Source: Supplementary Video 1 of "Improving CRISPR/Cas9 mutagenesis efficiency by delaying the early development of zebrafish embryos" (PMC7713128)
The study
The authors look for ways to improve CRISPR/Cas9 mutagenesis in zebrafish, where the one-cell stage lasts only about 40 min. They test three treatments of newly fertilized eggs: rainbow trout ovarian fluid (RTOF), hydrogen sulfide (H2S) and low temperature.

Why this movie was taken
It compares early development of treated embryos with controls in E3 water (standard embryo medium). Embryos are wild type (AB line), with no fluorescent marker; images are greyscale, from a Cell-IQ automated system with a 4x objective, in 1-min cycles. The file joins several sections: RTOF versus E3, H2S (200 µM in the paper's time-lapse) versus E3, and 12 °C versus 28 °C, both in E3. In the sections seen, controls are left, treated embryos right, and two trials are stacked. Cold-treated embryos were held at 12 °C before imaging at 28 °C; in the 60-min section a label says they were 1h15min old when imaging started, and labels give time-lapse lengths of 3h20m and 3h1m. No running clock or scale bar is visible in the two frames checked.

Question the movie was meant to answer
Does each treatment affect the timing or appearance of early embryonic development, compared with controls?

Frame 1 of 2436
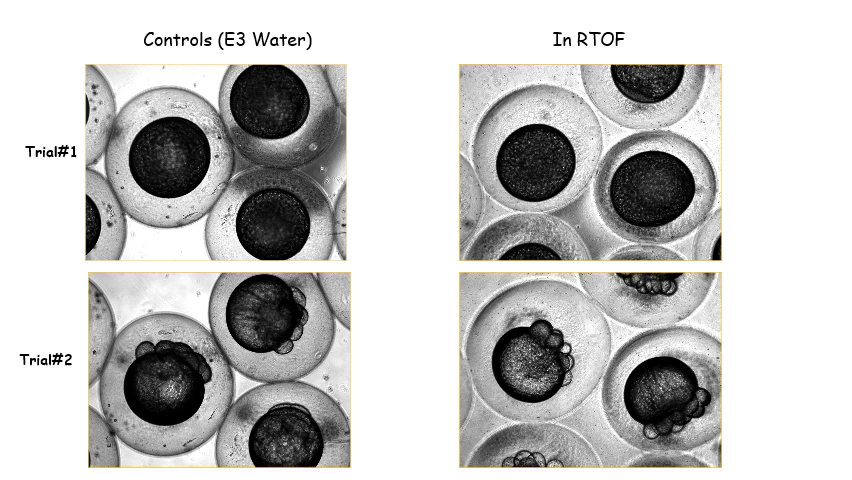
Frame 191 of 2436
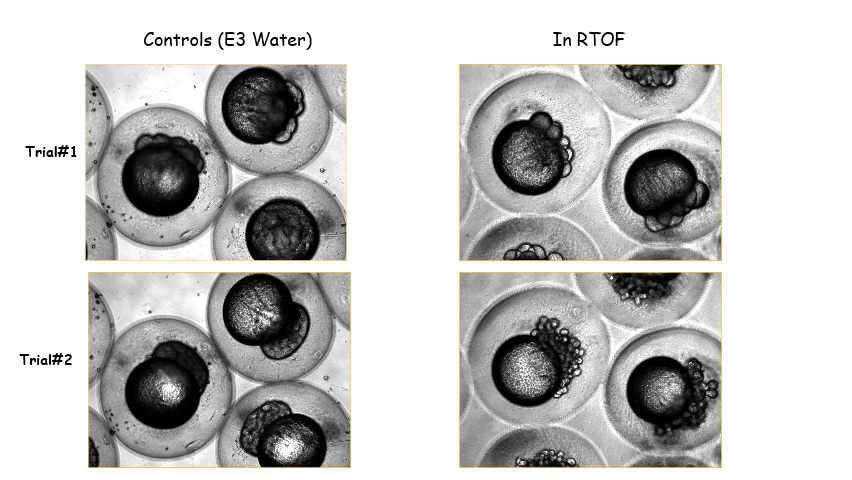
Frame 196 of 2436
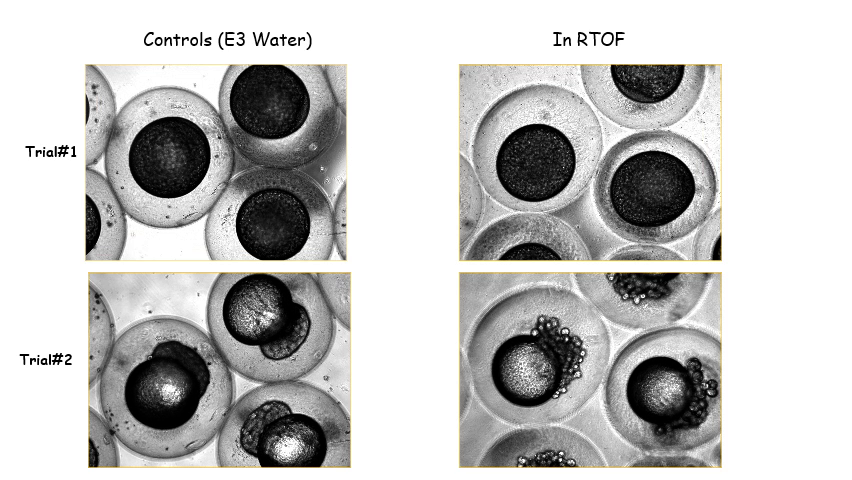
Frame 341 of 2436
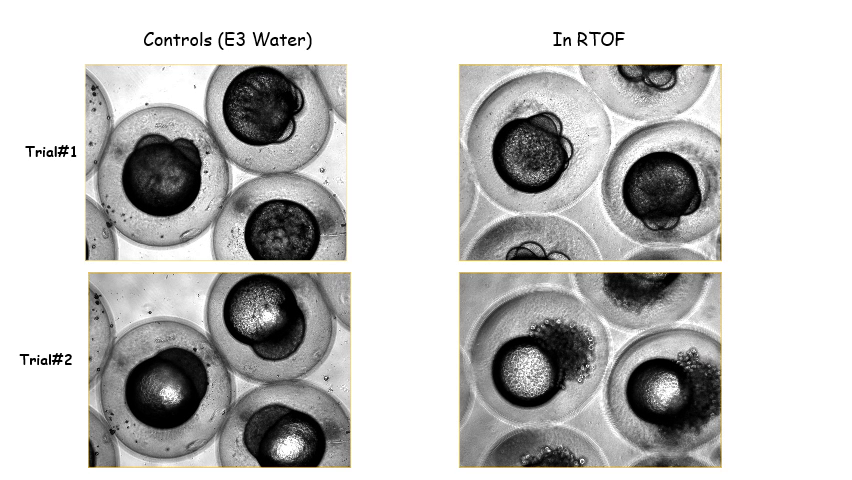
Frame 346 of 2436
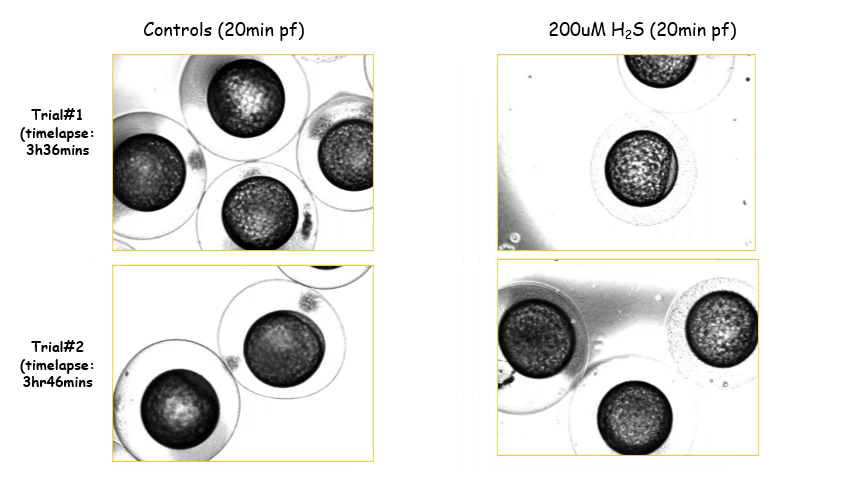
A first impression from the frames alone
RTOF blastomeres keep dividing but lose cohesion, forming a loose grape-like cluster instead of a smooth blastoderm. Seen: E3 caps become compact, smooth-edged mounds, while every RTOF embryo in view, including those cut by the field edge, becomes a heap of separate, round and ever smaller cells. Established: in E3, blastomeres flatten against each other between divisions through cadherin contacts. Inference: RTOF uncouples the cleavage programme from adhesion. Candidates are low free calcium at the cell surface, osmotic stress, pH, or an ovarian-fluid component crossing the chorion. The background predicts no form change, and this matters if RTOF is used to prolong the editing window.

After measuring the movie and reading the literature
Trout ovarian fluid makes zebrafish blastomeres fall loose
In one filmed group, all four zebrafish embryos in trout ovarian fluid went on dividing into a loose heap of round cells while three of three controls formed smooth caps; the source paper already shows this in a figure as a remarkable defect, and the movie's "Trial 2" is the same embryos as "Trial 1" filmed later.

The tests that would decide the mechanism - adhesion staining, a second clutch, matched salt controls, washout - cannot be run on this file, so only the form of the embryos is established.

A zebrafish embryo in ordinary medium turns its first cells into a smooth cap: cells round up at each division, then press together. In trout ovarian fluid (RTOF) this fails. In the single field filmed, 4 of 4 RTOF embryos become heaps of separate round cells that look ever smaller, while 3 of 3 E3 embryos become smooth mounds. In the one fully visible embryo per condition the outline score is alike until about frame 120 of the lower panel, then E3 settles at about 1.10-1.14 and RTOF climbs to about 1.21-1.36. Notch area rises clearly in 2 of 4 RTOF embryos and falls in 3 of 3 E3; one RTOF embryo hardly changes and one cannot be scored. A roughness score overlaps between groups because of one E3 embryo. By eye RTOF cells look rounder from the 8- to 16-cell stage, but the scores do not confirm a difference that early, and E3 too is briefly loose.

"Trial #2" is not another trial. Its first frame follows directly on the last of "Trial #1": same chorions, debris and cells, correlation 0.93 in both columns, against at most 0.25 in the other sections. The replication is therefore one field per condition, and a clutch or well effect cannot be excluded from the movie.

The best reading is that continuous RTOF prevents compaction while division goes on. Continued division is seen, and the paper's first three division times are near normal. Weakened adhesion is inferred from shape. General toxicity is the main rival: mortality reaches 66% after 120 min, and Fig. 1c shows lower survival already at 0 min. The responsible component is unknown; the first reader's calcium idea has no support found, since salmonid coelomic fluid is plasma-like in ions but alkaline, potassium-rich and protease-containing.

The source paper already reports the result: "remarkable defects in development from the 8-cell stage forward", with these same embryos in Fig. 1d. Related loss of blastomere adherence is known in par2a mutants. No other paper on cleaving embryos in ovarian fluid turned up. What is left as new is small: describing the defect as failed compaction, and showing that the two trials are one recording.

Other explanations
1. General toxicity with secondary loosening (about 15%): for, 66% mortality after 120 min and lower survival already at 0 min; against, 4 of 4 embryos keep dividing to small cells (by eye). End health is not visible.
2. Poor clutch or well (about 7%; it could coexist with 1): no second RTOF field exists because trial 2 is trial 1 continued. 3 of 3 E3 embryos compact, but whether they are siblings is not stated. The paper's separate survival counts, n = 196-296 per RTOF group, make an RTOF effect on health likely but do not score cell form.
3. Faulty cytokinesis rather than adhesion loss (about 3%): cells are discrete and get smaller by eye; nuclei not visible.
4. Focus or medium optics (below 1%): individual cells divide and the border itself changes.
Cause within RTOF: low free calcium is untested and has no support found (total Ca said to be plasma-like); osmolality, pH, K+, proteolysis and protein effects are all untested.

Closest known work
Nearest: PMC7713128 (source, opened): same embryos, same phenotype in Fig. 1d; left as new is only the description as loss of compaction, and the fact that the two trials are one recording.
PMC12173237 (opened, passages): par2a maternal mutants have "reduced compaction and adherence" of blastomeres, some detaching; genetic, with unequal cells and egg-activation defects.
PMC3994051 (opened, passages): March8 overexpression lowers surface E-cadherin and dissociates cells, at gastrulation.
PMC3798184 (opened, passages): ethanol lowers adhesion of blastomeres from 4.5 hpf embryos with little E-cadherin change; later and milder.
PMC11053066 (opened, passages): salmonid coelomic fluid composition; eggs, not embryos.
PMC8430650 (opened, passages): trout ovarian fluid 290 mOsm, pH about 8; sperm only.
PMC7179931 (opened, search for adhesion terms gave no match).
My searches found no other paper on cleaving embryos in ovarian fluid.

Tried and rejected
RTOF trial 2 as independent replication: rejected. RMS contour roughness as a score: groups overlap because of one E3 embryo. Notch score in the RTOF right and bottom-left embryos: no rise and unusable. Early onset in the outline score: not found. Focus/medium artefact: rejected. Duplicate trials in other sections: not found. Low free calcium as preferred cause: no support found.

